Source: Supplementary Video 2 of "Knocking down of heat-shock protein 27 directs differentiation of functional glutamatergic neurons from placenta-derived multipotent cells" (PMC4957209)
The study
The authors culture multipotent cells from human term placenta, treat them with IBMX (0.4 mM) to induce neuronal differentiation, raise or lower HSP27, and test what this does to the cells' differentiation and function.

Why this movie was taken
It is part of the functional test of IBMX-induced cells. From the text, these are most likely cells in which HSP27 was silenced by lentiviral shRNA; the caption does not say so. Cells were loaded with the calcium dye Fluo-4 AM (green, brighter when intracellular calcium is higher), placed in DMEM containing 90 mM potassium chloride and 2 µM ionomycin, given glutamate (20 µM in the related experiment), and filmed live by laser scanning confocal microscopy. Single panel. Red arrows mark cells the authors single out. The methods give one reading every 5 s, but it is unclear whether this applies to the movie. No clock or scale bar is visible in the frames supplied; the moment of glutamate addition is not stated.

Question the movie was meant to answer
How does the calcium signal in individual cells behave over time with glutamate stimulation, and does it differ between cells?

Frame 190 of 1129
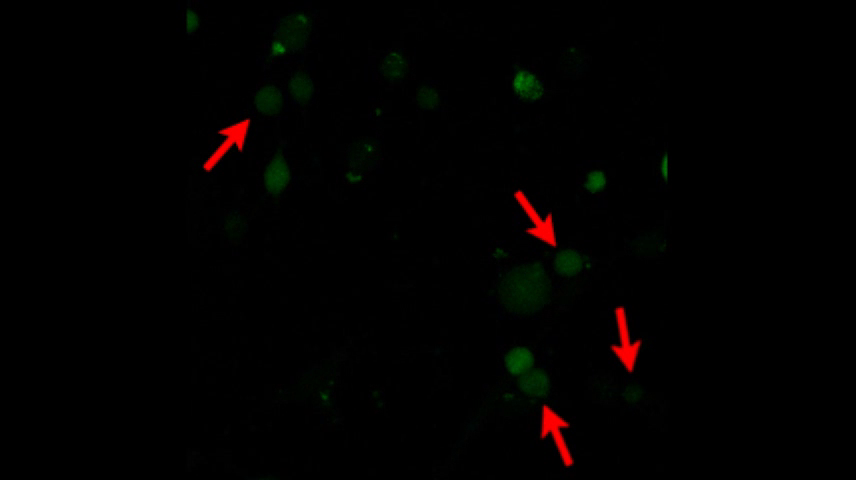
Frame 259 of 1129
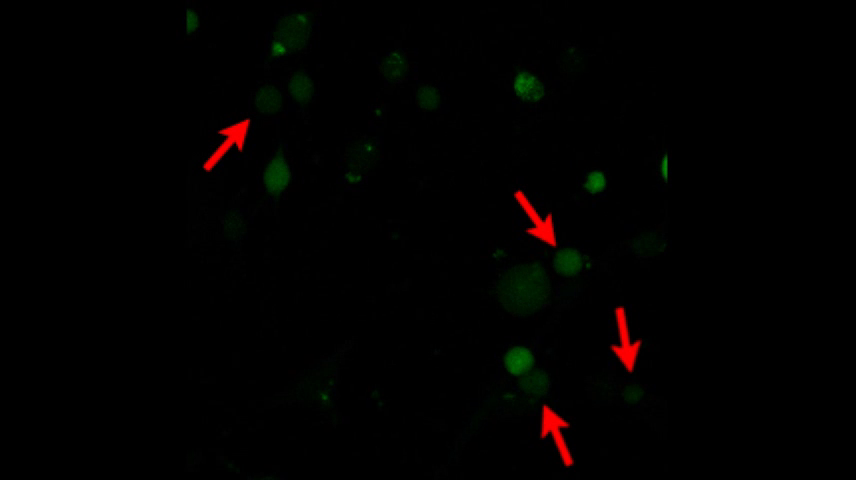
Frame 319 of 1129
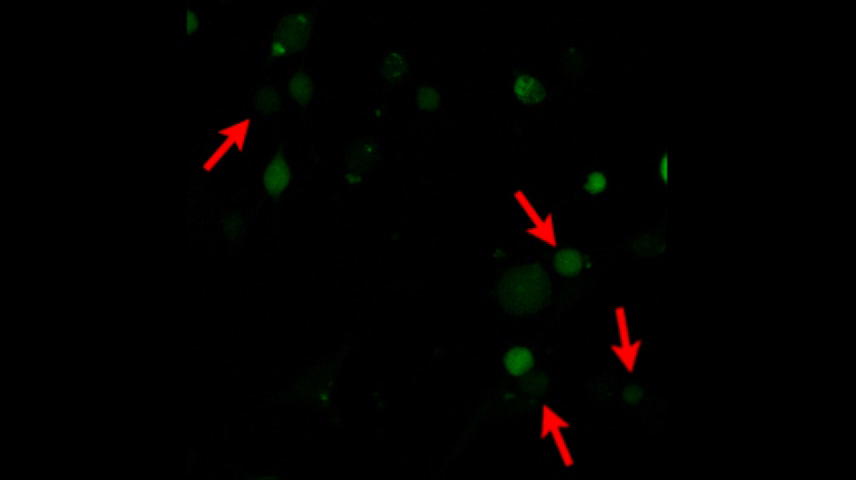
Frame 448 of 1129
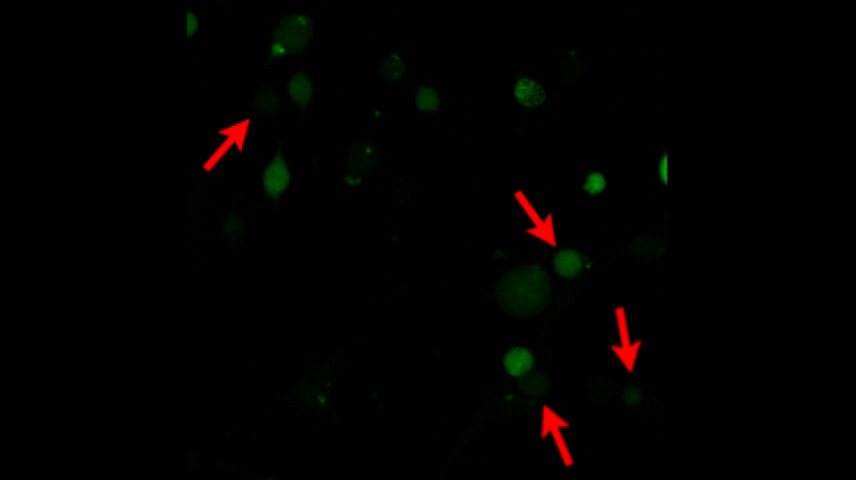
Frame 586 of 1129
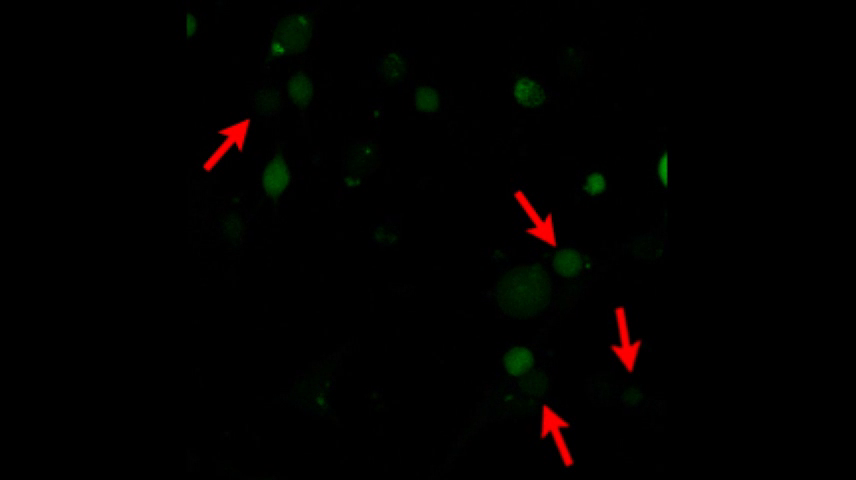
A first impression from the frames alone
Fast transients fall into two separated clusters, and the speckled unarrowed cell takes part in both. Seen: three non-touching cells peak within about 60 frames of each other early on (about 190 to 250). Three non-touching cells do so again late (about 1065 to 1075). Between the clusters, the only fast events I found are the lower cell's own second and third pulses. The speckled cell was not marked by the authors, yet it is the only cell active in both clusters, and the lower cell skips the second one. Inference: two shared cues, such as solution additions, a released factor or mechanical disturbance, could recruit whichever cells are ready, while the lower cell runs its own rhythm. With so few cells, chance remains a serious alternative.

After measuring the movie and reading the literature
Calcium pulses bunch twice, cause unknown
In one dish of stem-cell-derived cells, 5 of 20 measured cells gave eight brief calcium pulses, three bunched early and three late, and one unmarked cell was in both bunches, but what set the timing was not tested.

What could not be tested comes first: the paper gives no time of addition for this movie, its only other movie has no calcium signal, and nothing was blocked. The cause of the timing is therefore open.

What is seen is clear. Of 20 measured cells, five give eight fast calcium pulses on top of a slow rise and fall shared by nearly all cells. Early, the upper-left, speckled and lower cells reach half-height at frames 158, 178 and 180. Late, the far-right, round and speckled cells do so at 1018, 1042 and 1042. The lower cell pulses twice alone in between, peaking at 501 and 895. Against a baseline fitted on both sides, only the three named cells stand out in each group. The unmarked speckled cell is in both; its second rise is small, about 40%, but its diffuse body brightens, before the late field jump.

Two points narrow the claim. Each source image is held about ten file frames, so there are 114 time points. And two weaker, broader unarrowed events begin at about 236 and 301, so the gap is empty only of strong pulses.

Is the grouping more than chance? Shifted controls, corrected for choice of window, give p=0.006. With the two weaker events p is 0.027; without the late speckled pulse, 0.024. Removing the speckled cell altogether leaves p=0.11 or more. The pattern was noticed before testing, and the control ignores the shared slow rise, which could time the early group by itself. I read this as modest support for grouping, and none for a particular cause.

My best account, about even odds, is that cells pulse on their own under a shared bath, with the early group timed partly by that bath and the late one close to coincidence. A repeated shared cue is next (30%). A released factor is less likely: no wave is seen between the cells. The common step of Fig. 6A is not seen in these traces.

The paper reports the arrowed cells' intermittent influx and takes it to imply synaptic signalling. It plots no single cells and mentions neither grouping nor the speckled cell; Fig. 7 has no calcium. Transients in a subset of human neural stem cells are known (PMC5671755). What remains new is a grouping of six pulses in one field. Repeat fields with an addition log, with and without an ATP-degrading enzyme, would decide.

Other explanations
1. Shared bath or mechanical cue behind both groups, about 30%. For: grouping survives the window correction (p=0.006); members do not touch. Against: 17 of 20 cells do not join each group; the only late field jump (1061-1071) follows the late onsets (1018-1042). No addition log. Fig. 6A puts glutamate at about 165-180 s with a sharp step; on a 5 s clock that would be about frame 330-360, where no common step is seen, but its clock may not be the movie's.
2. Released factor or signal between cells, about 12%. For: ordered onsets, far-right then round and speckled; upper-left then speckled and lower. Against: cells outside the named trio do not rise in step, so no wave is seen; round and speckled, 149 and 407 px from far-right, reach half-height at the same source image. Three cells cannot give a speed.
3. Artefact (focus, drift, codec, display) behind the strong pulses, about 5%. For: drift of about 6 px in y over the movie; some debris specks also follow the slow hump, so part of that hump may be focus. Against: other cells stay flat during the pulses.
The remaining few percent: something else.

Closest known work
Nearest: PMC5671755 (opened, passages): differentiating human midbrain stem cells, Fluo-4; spontaneous transients in 51% of cells, variable in frequency and size. Same: pulses in a subset of cells. Differs: no KCl/ionomycin bath, other cell source. Left as new: only that six of eight pulses fall in two groups in this one field.
PMC4957209 (opened, source): intermittent influx in arrowed cells; no timing analysis.
PMC4203723 (opened, passages): human mesenchymal stem cells, some oscillate, some do not.
PMC8533133 (opened, passages): adipose stem cells with slow oscillations; its introduction cites an ATP autocrine/paracrine trigger, a possible diffusible cue.
PMC5640625 (opened, passages): astrocyte waves reach distal cells by extracellular ATP; a wave from a stimulated cell, not seen here.
PMC8930865 (opened, passages): same group, astrocyte differentiation, plate-based calcium assay; no such pulses in passages read.

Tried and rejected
Codec keyframes as cause of pulses: signals step with each source image, about every 10 frames, not just at multiples of 60. Field jump as cause of the late group: it follows the onsets. Moving specks as cause of the speckled cell's late rise: the diffuse body rises too. Other cells joining late: one-sided linear extrapolation gave x300,y90 +15% and x233,y228 +18%, but with a baseline fitted on both sides these fall to +1% and +2%, so curvature explains them. All-cell high-pass test: significant, but the shared slow rise enters it, so not used. x380,y250 step: a faint object drifting in.

